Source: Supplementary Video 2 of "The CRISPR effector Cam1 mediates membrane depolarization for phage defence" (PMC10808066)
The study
The authors put a type III-A CRISPR-Cas system carrying Cam1 from Nitrosococcus halophilus (NhCam1) into Staphylococcus aureus RN4220 and test what this protein does to the host cell when the CRISPR response is switched on.

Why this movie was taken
It follows individual cells carrying two plasmids, pCRISPR(NhCam1) and pTarget. The drug aTc induces pTarget to make an RNA matching the CRISPR guide, which triggers the response. A companion movie shows control cells without a targeting spacer. Single panel, phase contrast, no fluorescent marker. Cells sit in a CellASIC microfluidic plate at 37 °C. The methods give one image every 2 min for 8 h: plain BHI medium for the first 75 min, then BHI with 125 ng/ml aTc. Labels in the frame give the medium and the time; the clock appears to show whole hours only. No scale bar is visible; the camera pixel is 65 nm. Whether this strain's Cas10 nuclease is mutated is not stated for this movie.

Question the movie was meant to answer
What happens to individual cells, and to their number, before and after the inducer is added?

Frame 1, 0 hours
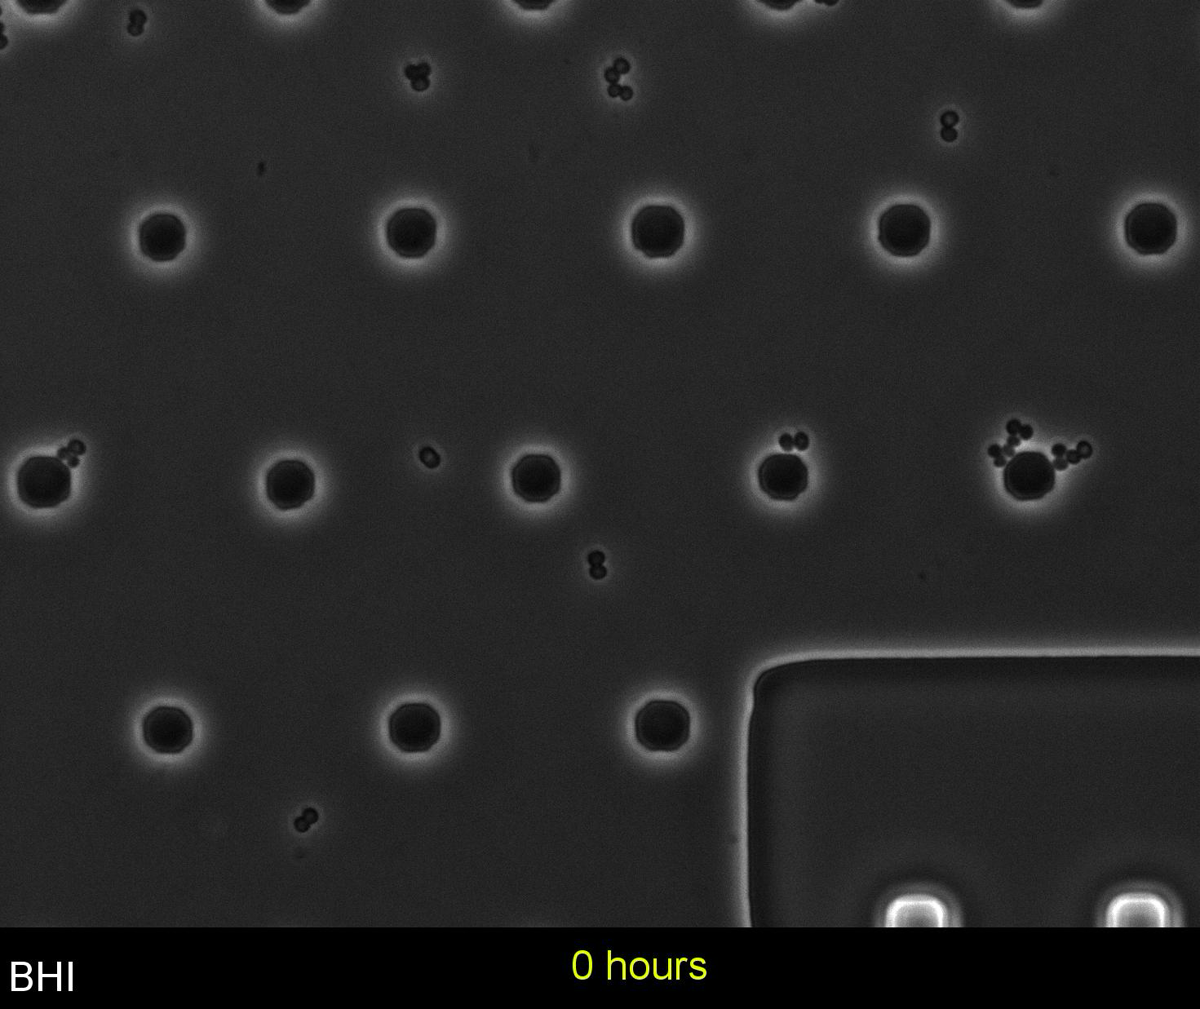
These Staphylococcus aureus cells carry a type III-A CRISPR system whose Cas10 complex uses a guide RNA to look for matching transcripts. When such a complex binds its target RNA, Cas10 is known to convert ATP into cyclic oligoadenylates, second messengers that switch on accessory effectors. Cam1 is one of these, a membrane protein with a cytoplasmic CARF domain that senses the messenger. Here aTc will relieve repression of the target transcript on pTarget, so the experiment asks what activated Cam1 does to its own host, with no phage present to kill the cell.

For now the cells are in plain BHI, so the target should be largely silent and Cam1 idle, apart from any promoter leak. Roughly three dozen cocci sit as pairs and small clusters, some lodged against the chamber's much larger support pillars. The pairs and clusters fit S. aureus biology: it divides in successive perpendicular planes, and sisters often stay attached. Nearly all cells are compact and phase-dark, meaning they retain dense cytoplasm, and I see no clear ghosts of lysed cells. They look intact, but a single frame cannot show growth; the 75 minutes before inducer provide that baseline.

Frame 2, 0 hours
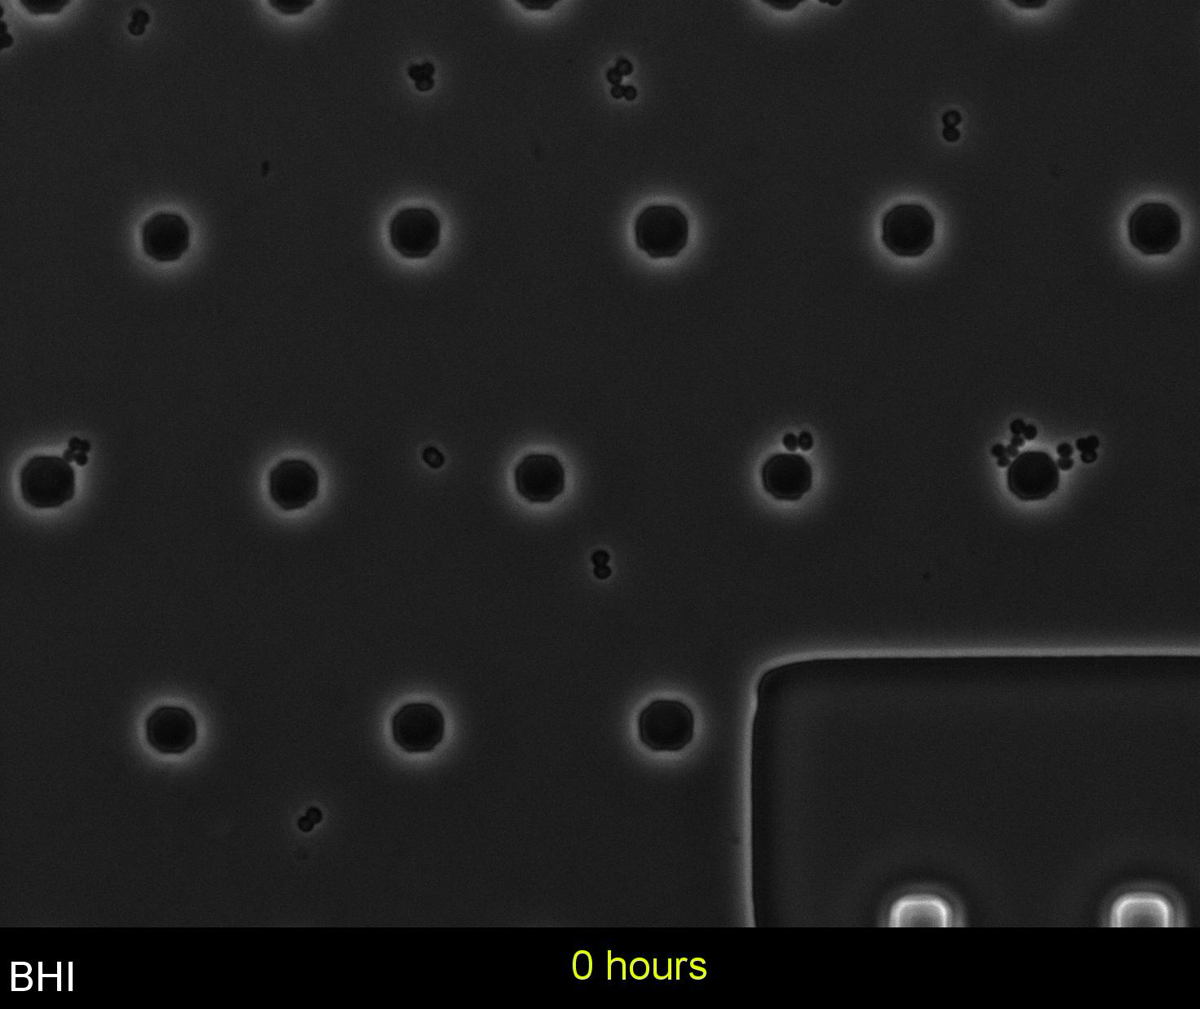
At least two cells appear to finish dividing within the first two minutes in plain BHI, so the population is already growing while the target transcript is uninduced and Cam1 has little or no messenger to sense. At the outer end of a chain on the most crowded pillar, one large coccus with a pale centre and dark rim is replaced by two compact dark cocci. In the group beside the edge pillar a similar large coccus also gives way to two, taking that group from three cells to four. S. aureus has no flagella and each change adds a cell, so sisters separating is a better reading than flow alone, although cells tipping down into focus could contribute. The pale centre just before the split probably marks a large, nearly divided cell rather than damage.

The isolated pairs keep the same arrangement and compact, phase-dark bodies, and no cell has turned into a pale ghost. Any leak from the promoter has therefore not visibly harmed them so far.

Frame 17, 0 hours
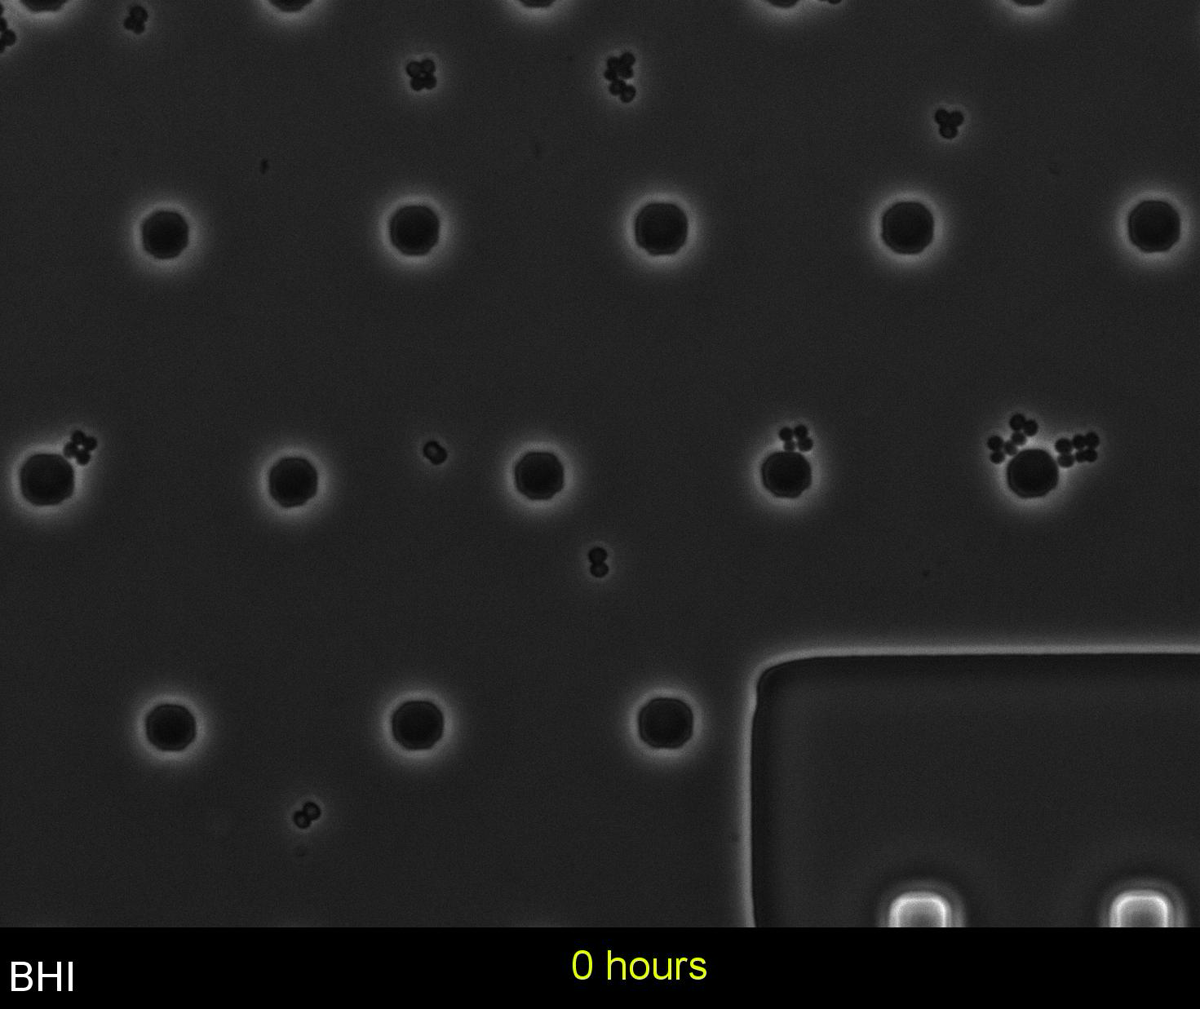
The cells are now growing and dividing in plain BHI, so they were viable before inducer, and any leaky target transcription is not stopping proliferation. The pair touching a pillar became four cocci in a square within the first few minutes: both sisters split at nearly the same time, perpendicular to the line joining them, as expected for S. aureus turning its division plane by a right angle. A free pair has become a trio because only one sister has visibly split. Other clusters have also gained cells, from about three dozen in all to nearly fifty, while several pairs have not, so division is asynchronous across the population.

The new outlines appear abruptly within a few frames. In S. aureus, the septum is built gradually inside a nearly round cell, then the peripheral wall cracks and the daughters pop apart within milliseconds (PMC4999543), staying hinged; that probably explains the sudden shape changes here. I see no clear lysis.

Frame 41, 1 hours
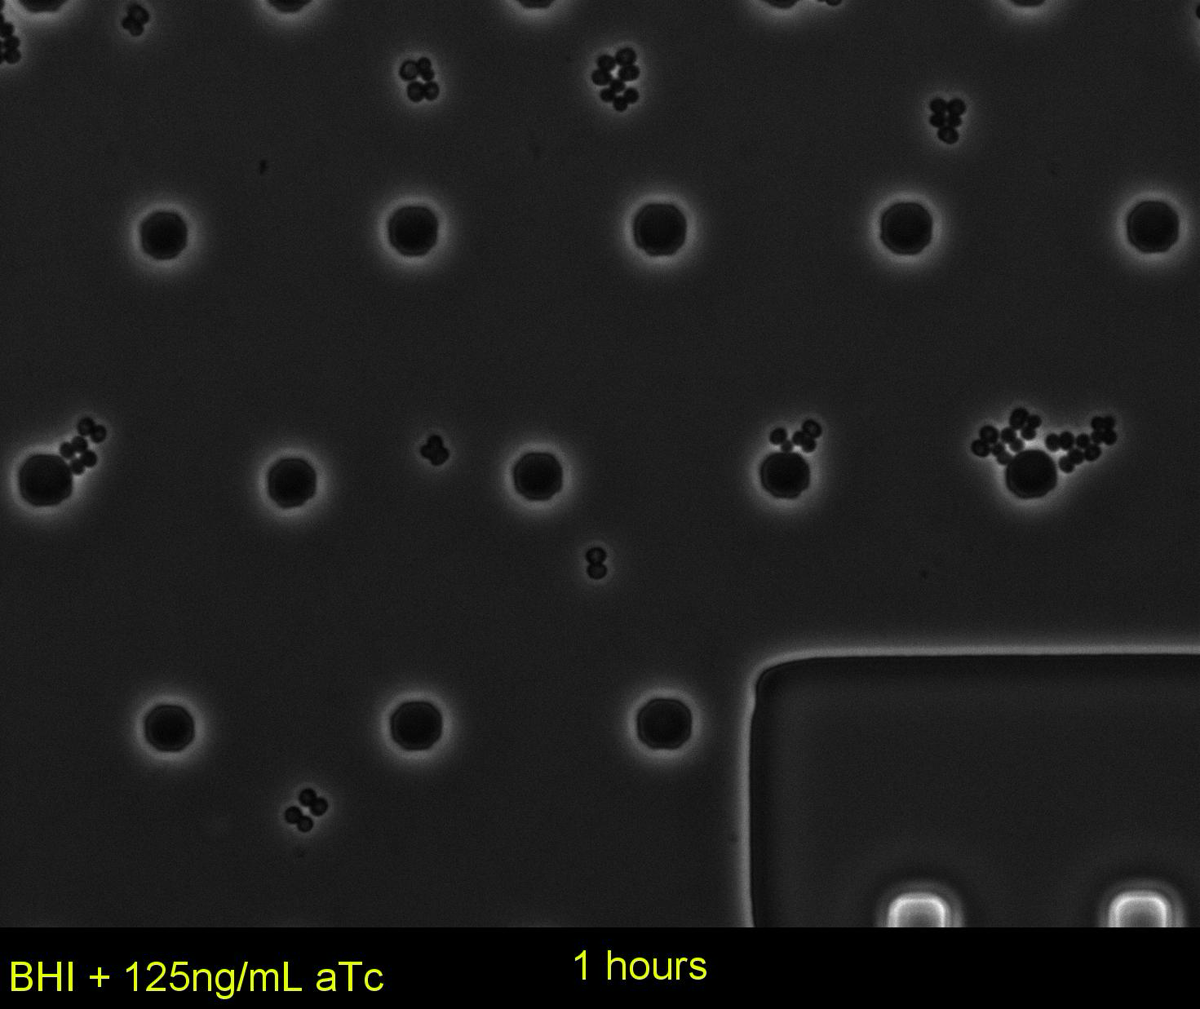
The population enters the inducer phase while actively proliferating. In plain BHI, the colony around the most crowded pillar has grown from about twelve cocci to about nineteen, most other clusters have gained cells, and the whole field has roughly doubled since the start, a doubling time of about 75 to 80 minutes. One free pair became a trio and then a square of four as its sisters split one after the other; the square has since opened into two pairs without gaining cells, probably as the remaining wall links gave way. Another pair has reached three. A nearby pair has not divided, but both of its cocci have broadened, so it is growing slowly even before induction.

The medium now contains aTc, but only for minutes, and the cells remain phase-dark and intact. A delay is expected: aTc must enter, derepress the target, and allow Cas10 to make enough messenger to activate Cam1. The former trio beyond the pillars now shows five or six cells, an increase that appeared around the medium switch; their septa were probably built beforehand, so this does not show resistance to Cam1.

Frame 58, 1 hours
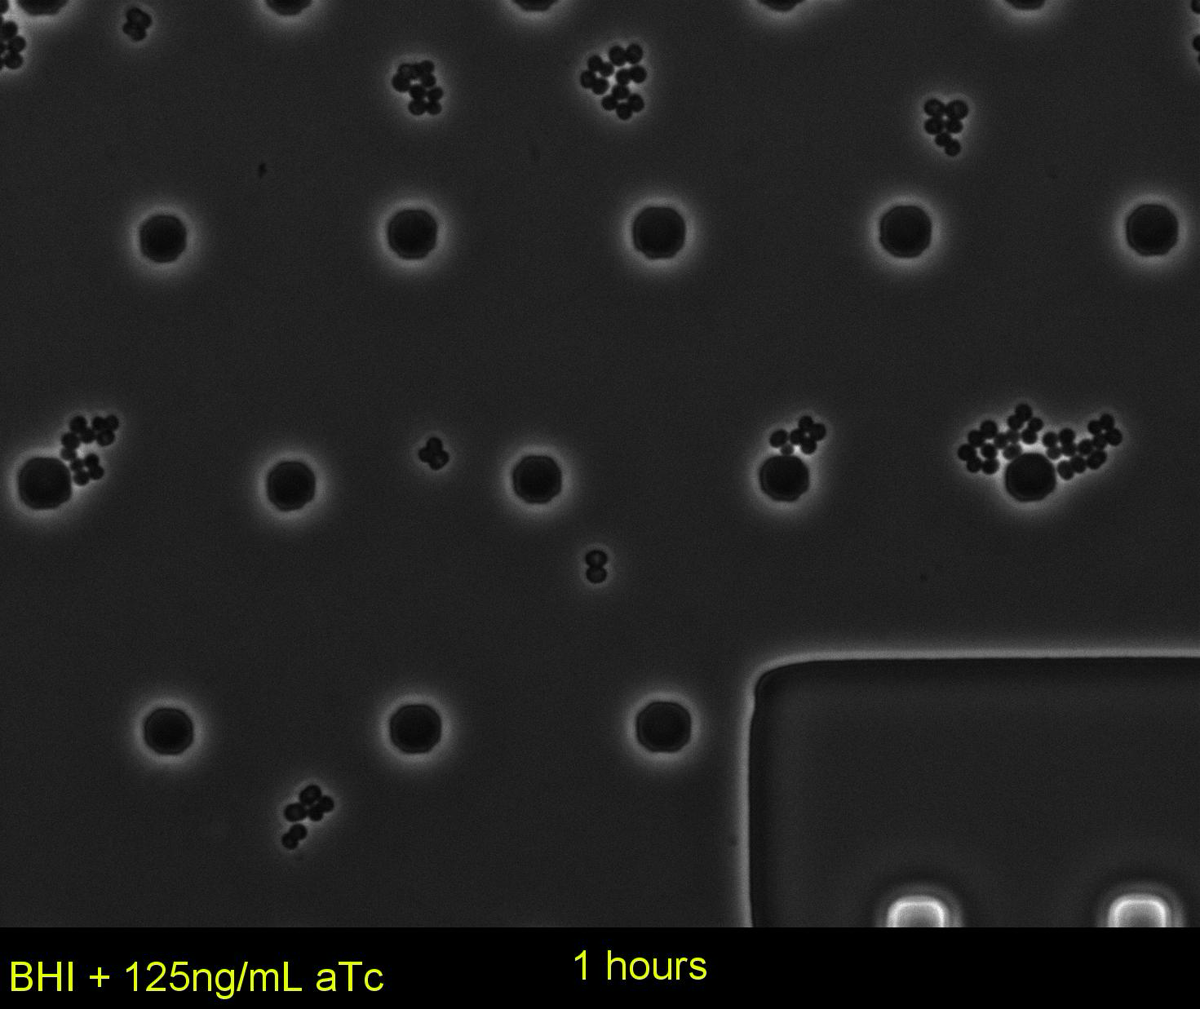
Most cells are still dividing roughly 40 minutes after the inducer switch, so Cam1, if already activated, has not yet stopped them. The two linked pairs in open medium stayed at four cocci for most of the interval, then became six, with two of these broad and close to splitting. The group beside the edge pillar rose from about six to about eleven, mostly in the second half. The most crowded pillar colony and other clusters gained a few cells each. Overall the population grew about 1.4-fold, much like the companion cells without a targeting spacer over the same minutes, so no effect of induction is visible yet.

Divisions this late are harder to explain by septa completed before aTc arrived. Growth probably continued into induction while target RNA and cyclic oligoadenylate accumulated, although some septa may have been started earlier.

The response is uneven. The nearby trio has barely changed in number. The isolated pair is still two cells, but it is widening, and its upper sister is now clearly broader than its lower one. It is cycling slowly, and was slow before induction, so Cam1 cannot be blamed for that. All cells remain compact and phase-dark, with no visible lysis.

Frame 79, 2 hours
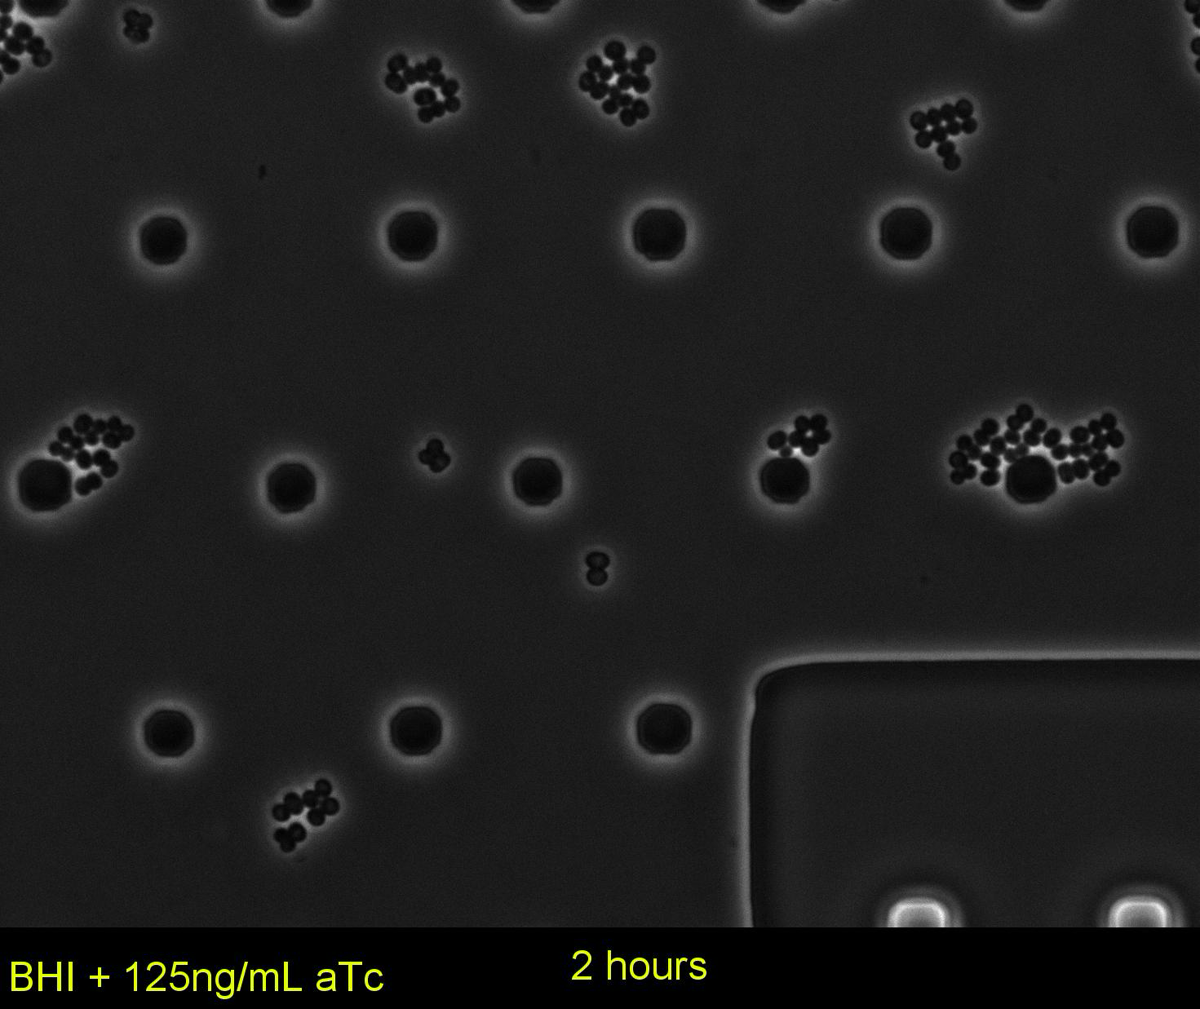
The population is still dividing roughly 80 minutes after the inducer switch, but more slowly, so Cam1 has neither lysed these cells nor imposed a uniform stop. The free group in open medium rose from six to about ten cocci and the group beside the edge pillar from about eleven to about fifteen. One free cluster gained most of its cells early, while others split or opened only near the end.

The field grew by about a third in roughly 40 minutes. Over the same minutes the companion cells without a targeting spacer about doubled, so poor conditions in this kind of chamber are not a sufficient explanation. The slowing fits cyclic oligoadenylate reaching active levels at different times in different cells, probably because plasmid copy number and target transcription vary.

The trio and the pair have not increased, though the pair's upper sister keeps broadening. The small knot near the edge of the field went from three cells to four as its largest coccus split. All stay phase-dark, which argues against lysis but would not reveal lost membrane potential, a plausible effect of a membrane effector.

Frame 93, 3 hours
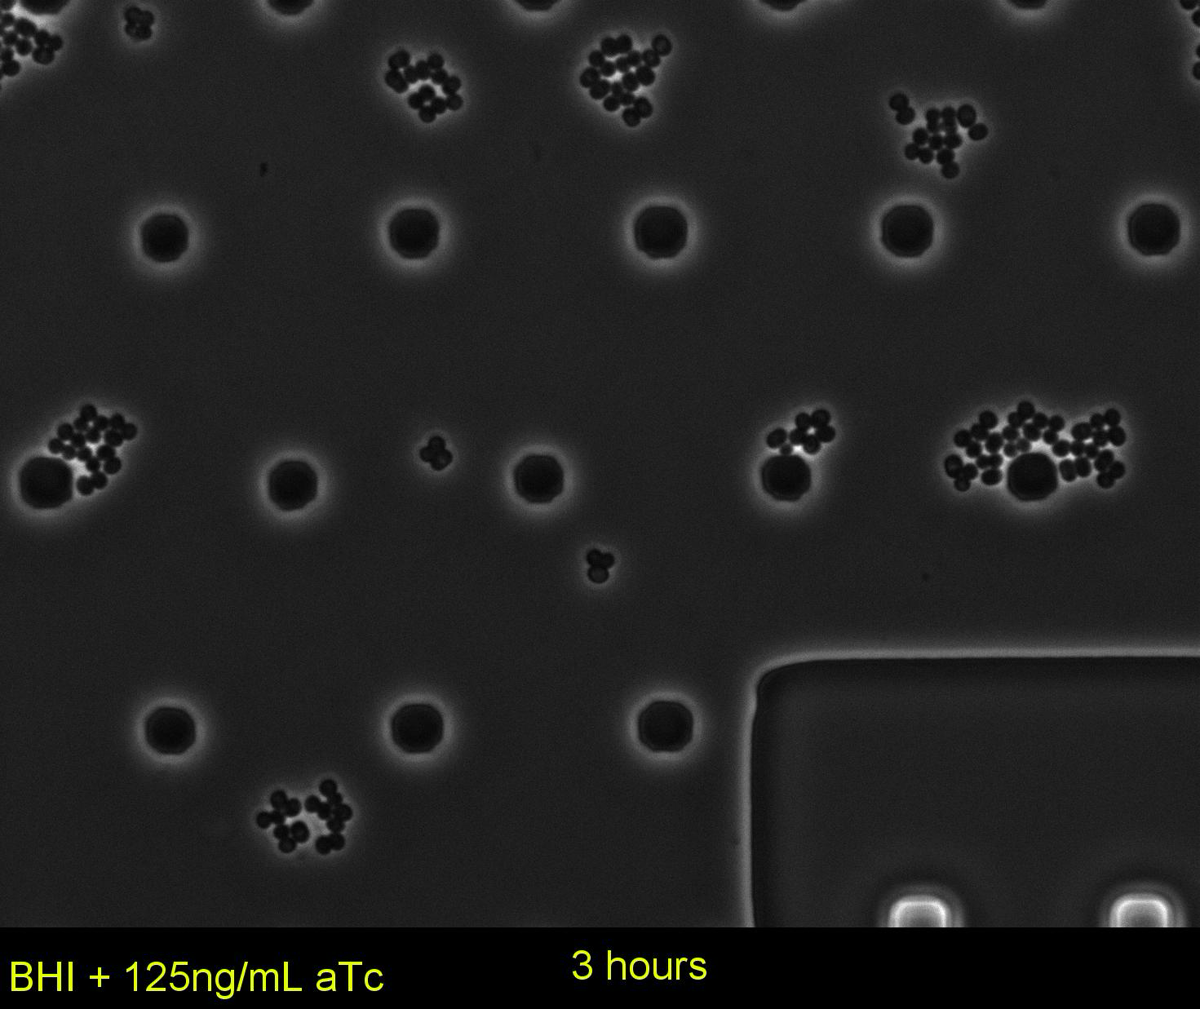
The population is still dividing, but patchily, almost two hours after the inducer switch, so any active Cam1 has not yet stopped every cell. The free group below the pillars rose from about ten to about fourteen cocci and, late in the interval, opened into two arcs. A free cluster on the opposite side gained a few cells as two cocci swung abruptly outward. In both, separating daughters probably broke old wall links and pushed neighbours apart.

The slow pair has become three: its upper sister, which had been broadening since before induction, finally split. The lower sister remains broad and undivided.

The trio, the knot and the small group beside a central pillar gained almost nothing, while the crowded colony gained few cells. Such unevenness could reflect Cam1 activating at different times, but the pair shows that a long pause need not mean arrest. All cells stay phase-dark, so I still see no lysis.

